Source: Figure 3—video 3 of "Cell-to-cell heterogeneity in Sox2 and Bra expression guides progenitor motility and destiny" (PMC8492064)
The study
The authors study the progenitor zone, a region at the posterior end of the bird embryo whose cells contribute to the neural tube and to the presomitic mesoderm. They measure the transcription factors Sox2 and Bra there, raise or lower them, track cells in living embryos and build mathematical models.

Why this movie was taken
It is part of the basic description of cell movement in embryos without altered Sox2 or Bra. A quail embryo was electroporated at about stage HH5 with H2B-GFP, which labels nuclei (white) in the transfected cells only, then cultured and filmed from about stage HH8. Ventral view of the posterior region, 10x wide-field, in-focus pixels combined from 10 Z levels, one frame every 6 min. Two panels show the same embryo: GFP signal alone on the left, and with example cell tracks (yellow) on the right; the published caption gives these sides the other way round. Clock in h:min, 00:00 to 03:54. Scale bar 100 µm.

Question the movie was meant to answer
How do individual posterior progenitor cells move over time, relative to their neighbours and to the region as a whole?

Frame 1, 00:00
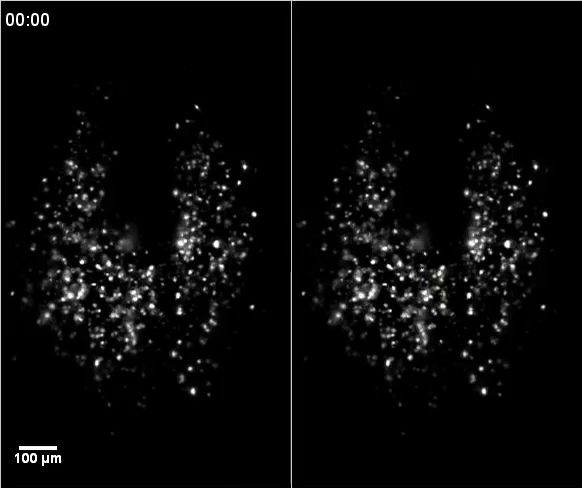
The posterior end of a quail embryo is building the body axis from a progenitor zone, where neighbouring cells have not all settled between neural tube and presomitic mesoderm. From other work, many of these cells co-express Sox2, which favours neural fate, and Bra, which favours mesoderm. Cells with more Bra tend to leave and join the mesoderm on either side, while cells with more Sox2 tend to enter the neural tube. Some remain and travel tailward with the zone as the axis lengthens. The movie probes how individual cells move while the population does this, with Sox2 and Bra unaltered.

H2B-GFP marks nuclei only in transfected cells, so gaps between nuclei are not empty tissue. At this start the labelled cells form two flanks, probably largely presomitic mesoderm and its precursors, on either side of an unlabelled axial strip likely to include the notochord. The flanks meet behind that strip in a crowded region, presumably the progenitor zone, with sparser cells further tailward. Labelling is mosaic and denser on one side, which probably reflects electroporation rather than biology. The example tracks are only beginning near the midline of the crowded region, so one frame cannot yet show direction, mixing or fate.

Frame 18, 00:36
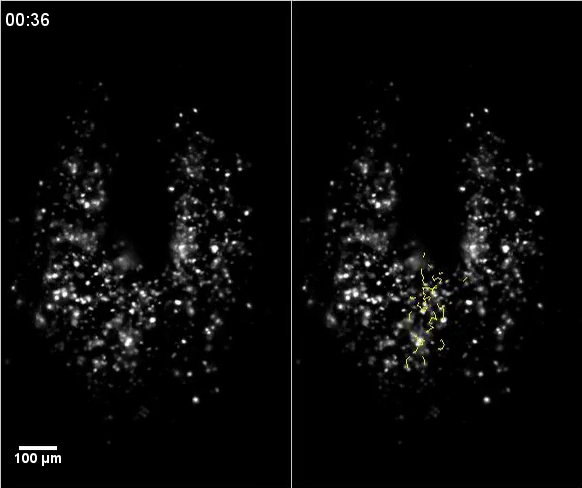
The progenitors move individually while the tissue around them shifts tailward. Within about half an hour, the tracked cells near the midline have made short, bent paths pointing in different directions, even between close neighbours, so they are not travelling as a rigid sheet. Such paths suggest local rearrangement and partial mixing, probably through protrusive motility with repeated exchange of contacts; some of the jaggedness may come from the 6-min sampling and the flattening of depth.

Meanwhile the rear end of the unlabelled axial strip and the crowded cells behind it move tailward by a few tens of micrometres, whereas cells further forward in the flanks shift much less. This fits axis elongation concentrated posteriorly. Some outer cells on one flank also edge toward the midline, perhaps early convergence. No tracked cell has yet clearly joined the mesoderm or neural tube: one sideways path appears but soon drops out of the display, so its fate is unknown.

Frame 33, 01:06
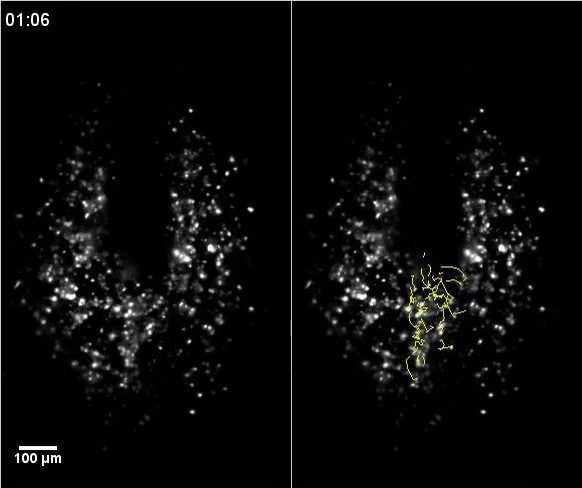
The progenitors keep rearranging individually while the zone they occupy moves tailward. The tracked paths have lengthened and still bend, cross and diverge. Some run mainly tailward along the midline, while neighbours turn sideways. This fits a population whose cells exchange neighbours, though crossing lines alone do not prove contact because depth is flattened.

Two tracked cells leave the front of the zone sideways. Their curved paths grow outward and then tailward, and a nucleus rides at each growing tip until it reaches the inner edge of one flank; one of them covers about 20 µm outward in the last 18 minutes. This is the behaviour expected of progenitors entering presomitic mesoderm, as cells with more Bra are expected to do, but Sox2 and Bra are not visible here, so the exit is seen and the fate is only probable. Some paths drop out of the display and return, so drawn length is a poor measure of speed.

The unlabelled axial strip extends tailward by about 25 µm more, and labelled cells behind it gather into a narrower midline column, consistent with modest convergence accompanying elongation. Forward cells in both flanks also edge inward by under 10 µm.

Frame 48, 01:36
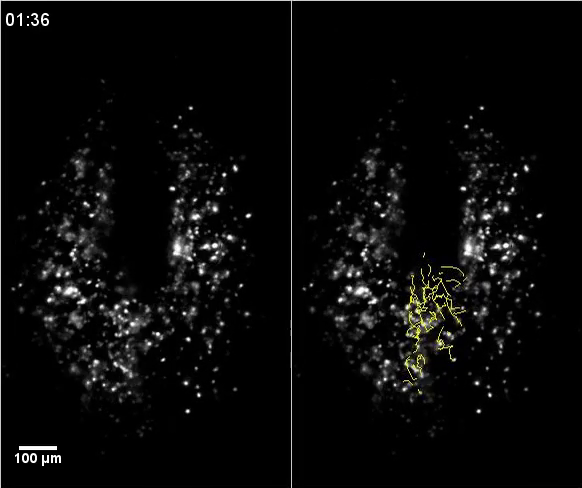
The progenitor zone keeps moving tailward as its cells rearrange inside it. The rear of the unlabelled axial strip advances by nearly 30 µm, and the forward edge of the crowded cells retreats with it. The foremost midline paths have not grown, so new movement is now drawn mostly in the middle and rear of the zone. Some cells there add bent or looping segments, while one cell on one side travels about 30 µm obliquely outward and as far tailward. Such differences between neighbours fit a weakly directed, mixing population whose individual motility is superimposed on tissue drift.

Of the two paths that reached the flank, one adds nothing more, while the other hooks back toward the midline by 10 to 15 µm. Arrival at the flank edge is therefore not necessarily a final commitment, and mesoderm entry remains unproven. The narrow midline column noted earlier is now broader and less distinct, which weakens the case for convergence there. Forward cells in both flanks still edge inward by 5 to 10 µm, so convergence, if present, is modest and mostly lateral.

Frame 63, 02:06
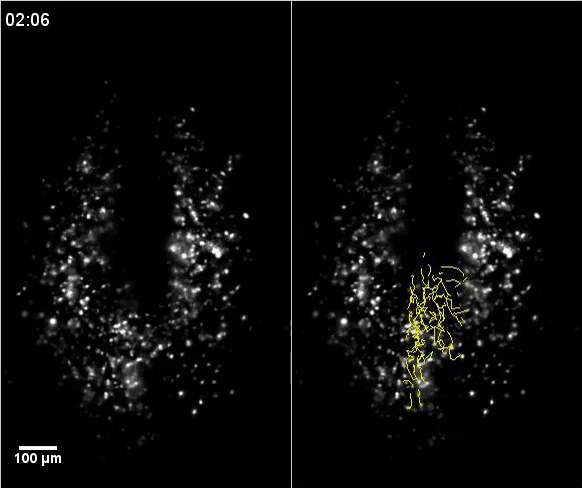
The progenitor zone continues tailward while its cells keep rearranging. The rear of the unlabelled axial strip and the crowded cells behind it have moved back by roughly 40 µm, whereas a bright cluster in one flank has barely shifted lengthwise, so elongation still looks posterior.

The oldest midline paths now overlie unlabelled tissue, so they are mostly trails from which cells have moved on, rather than places where cells stopped. At the rear, two neighbouring paths extend fairly straight tailward, while cells slightly ahead and to one side loop or hook outward. The straight runs could be mainly shared tissue drift; the loops probably add individual motility with little persistent direction.

Beside the retreating strip, the inner edge of one flank has become more populated, perhaps as cells are left behind as presomitic mesoderm, though local inflow or focus could contribute. The other flank edges slightly inward, again consistent with modest convergence. Fate remains unresolved without Sox2 or Bra readouts.

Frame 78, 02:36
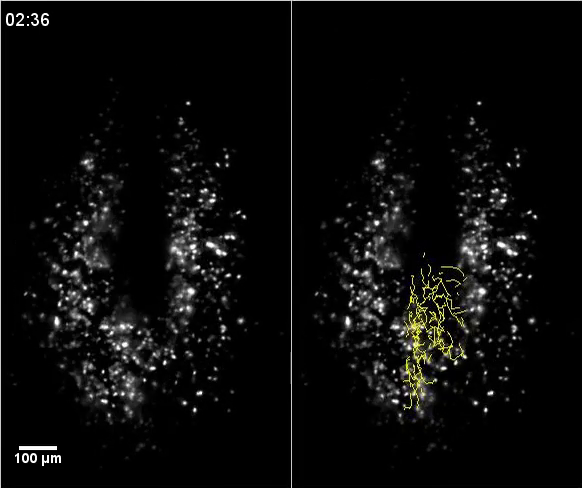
The progenitors keep exchanging places while the zone carries them tailward at much the same pace as before, roughly 25 to 30 µm in this half hour. New track segments mostly fill in the middle and rear of the traced area, with hooks and small loops to either side, and barely extend its rear limit, although the labelled tissue there does move. A few cells at the front of the zone linger almost level while the mass behind them advances, so drift is shared unequally. This again fits poorly directed motility on top of a sustained collective movement.

The forward tips of both flanks shift headward by roughly 10 µm, and cells in both forward flanks edge inward by 5 to 10 µm. The unlabelled axial strip between them narrows by about 20 to 30 µm, more than in the preceding half hour. Convergence is therefore bilateral and probably squeezes the tissue lengthwise; in other work on chick embryos, expanding presomitic mesoderm compresses the axial tissues and promotes their elongation (PMC11466625). Because the forward tissue also moves, separation between landmarks is now the safer measure of elongation.

The labelled column along one inner flank fills in further tailward beside the zone. No tracked cell demonstrably joins it in this interval, so deposition as mesoderm is plausible but unproven.

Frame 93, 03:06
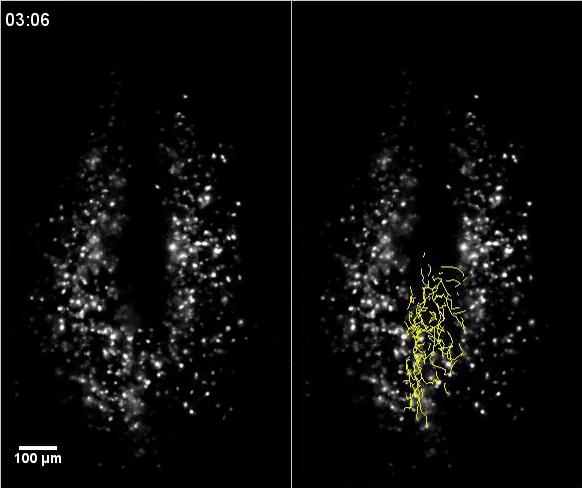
The progenitor zone continues its steady tailward advance, about 30 µm in this half hour, while its cells continue to move individually. The rear tracks along the midline now run about 40 µm further tailward, slightly more than the tissue around them. On one side, new segments loop, hook or run obliquely tailward, and neighbouring cells still differ in path. This again fits poorly persistent motility superimposed on shared drift.

The rear of the unlabelled axial strip follows by roughly 25 µm, whereas sparse lateral cells level with the rear of the zone, probably nascent paraxial mesoderm, move only about 5 to 10 µm lengthwise. Midline tissue is therefore probably sliding past its flanks, not carrying the whole posterior region back equally.

The forward flank tips shift headward by about 15 µm and inward by about 10 µm, and the unlabelled strip narrows by a further 20 µm or more. The tissue lengthens at both ends as it narrows, which supports elongation with bilateral convergence. The drawn trails also lose some older forward segments, so they are incomplete histories. No tracked cell demonstrably enters the flank mesoderm.

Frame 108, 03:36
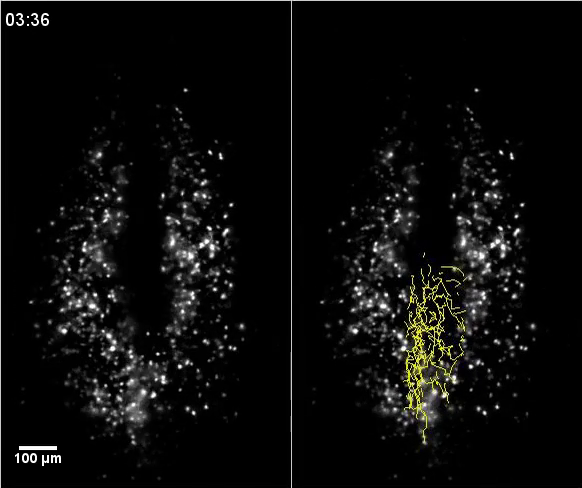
The progenitor zone moves further tailward and gathers toward the midline, while its cells still differ in their paths. Crowded cells behind the unlabelled axial strip shift tailward by about 30 µm, and those nearest the strip form a brighter, more compact midline column, so the narrowing that faded at 01:36 has returned. Convergence probably contributes, though changing focus could exaggerate the density.

The rearmost tracked nucleus runs almost straight tailward by about 45 µm, whereas other rear tracks beside it barely extend and those to one side turn or hook. Shared drift probably supplies about two thirds of the straight run, with individual motility making neighbours diverge. Sparse lateral cells level with the zone on one side now move tailward too, by about 10 to 15 µm on average, and labelled cells on the other side by 15 to 20 µm. The flanks are thus dragged along or follow at up to about half the midline rate, so the slippage is partial.

One forward flank tip moves headward by nearly 20 µm. Both flanks edge inward by roughly 5 to 10 µm, with a few outer cells moving about 15 µm, so convergence continues on both sides. No traced cell can be assigned to neural tube or mesoderm.

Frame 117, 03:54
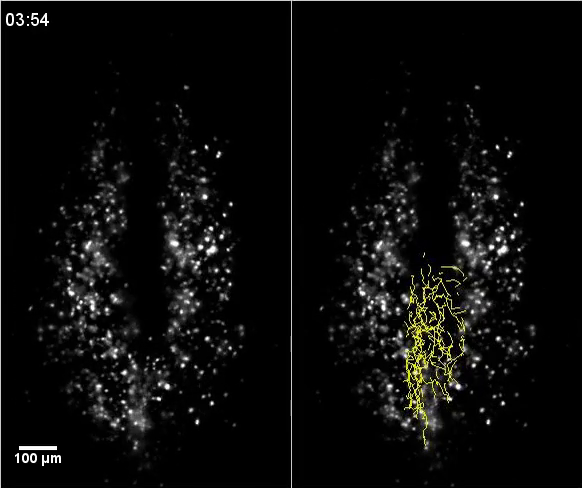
The progenitor zone ends the movie still moving tailward, by about 13 µm in these 18 minutes, a little slower than its earlier 50 to 60 µm per hour. The rearmost tracked nucleus and a lone cell at the rear of the unlabelled axial strip each shift about 10 to 15 µm. The remaining paths gain little, so there is scant new evidence of individual motility. The midline column dims and loosens partly, though it stays brighter than at 03:06, so the compaction at 03:36 is relaxing or was partly a focus effect.

On one side, a few sparse lateral cells level with the zone move tailward by 15 to 25 µm, while most barely change level and several drift about 10 µm outward. The midline therefore still slips past its flank on average, but individual lateral cells vary widely. A forward flank tip edges headward by less than 10 µm, while the outer flanks barely converge.

Across nearly four hours, the zone travels tailward by roughly 220 µm as a population while its cells follow looping, divergent paths within it. That fits drift shared with the tissue plus weakly directed motility, probably allowing mixing; fate allocation remains unseen.

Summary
The quail progenitor zone travels tailward as a population while the cells inside it move individually. From other work, Bra favours exit to mesoderm and Sox2 favours neural tube entry, but neither is visible here; H2B-GFP reports only the positions of transfected nuclei. At 00:00 the zone lies behind an unlabelled axial strip. By 01:06 tracked cells have bent, crossing and divergent paths, and two of them have moved outward from the front of the zone to the inner edge of one flank. By 02:06 the oldest midline paths overlie unlabelled tissue, because the zone has moved on. Looping and oblique paths continue through 03:06, and one path runs nearly straight tailward by 03:54. The zone drifts at a steady 50 to 60 µm per hour, slowing only slightly in the last 18 minutes, for a total of roughly 220 µm. Forward flank tips shift headward from about 02:06 and both flanks close in on the midline, so the tissue lengthens at both ends as it narrows. Convergence and local motility probably both contribute.

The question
Individual progenitors follow irregular paths that differ between close neighbours, while their population shifts tailward. Neighbouring nuclei in the zone change position relative to each other by about 20 µm in 30 minutes, against about 13 to 16 µm in the flanks, though linking errors in the crowded zone may inflate this. Shared drift over the same time is about 28 µm, so the two are comparable. This fits weakly directed motility superimposed on shared drift, probably allowing neighbour exchange. The movie answers the question partly. The frames at 01:06, 02:06 and 03:06 show divergent and looping paths, and comparing 00:00 with 03:54 shows the collective displacement. The drawn tracks are not corrected for tissue movement, so the share due to individual motility cannot be read directly from them. Only example cells are traced, depth is flattened, and some trail segments disappear and return. Crossing lines therefore do not prove contact or exchange, and fate is not shown.

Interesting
1. The unlabelled axial strip narrows by nearly half, from about 170 µm to 80 to 100 µm, fastest between 02:06 and 03:06, with the inner edge of one flank moving in more. Flank tissue may press on the axis, as expanding presomitic mesoderm does in chick (PMC11466625), or the axis may narrow itself. I am fairly sure of the narrowing, but not the cause or asymmetry. Ablating one flank, with the notochord and neural tube labelled, would test this.

2. Sparse lateral cells level with the zone move tailward at only about 10 to 20 µm per hour through most of the movie, while the zone moves at 50 to 60, and the difference shrinks between 03:06 and 03:36. Midline tissue probably slides past its flanks almost throughout. Confidence in the average is good, but individual cells vary widely. Dense tracking with labelled extracellular matrix would separate cell motion from tissue motion.

3. One inner flank fills with labelled cells progressively further tailward as the zone passes, first by 01:06, then near 02:06 and again by 03:36. Two tracked cells move outward to its edge by 01:06, one of which then hooks partly back. Progenitors may be deposited there as presomitic mesoderm, but local inflow or focus could contribute. Confidence is moderate for outward movement and low for fate. Photoconverting zone cells, then staining Sox2, Bra and Tbx6, would test it.

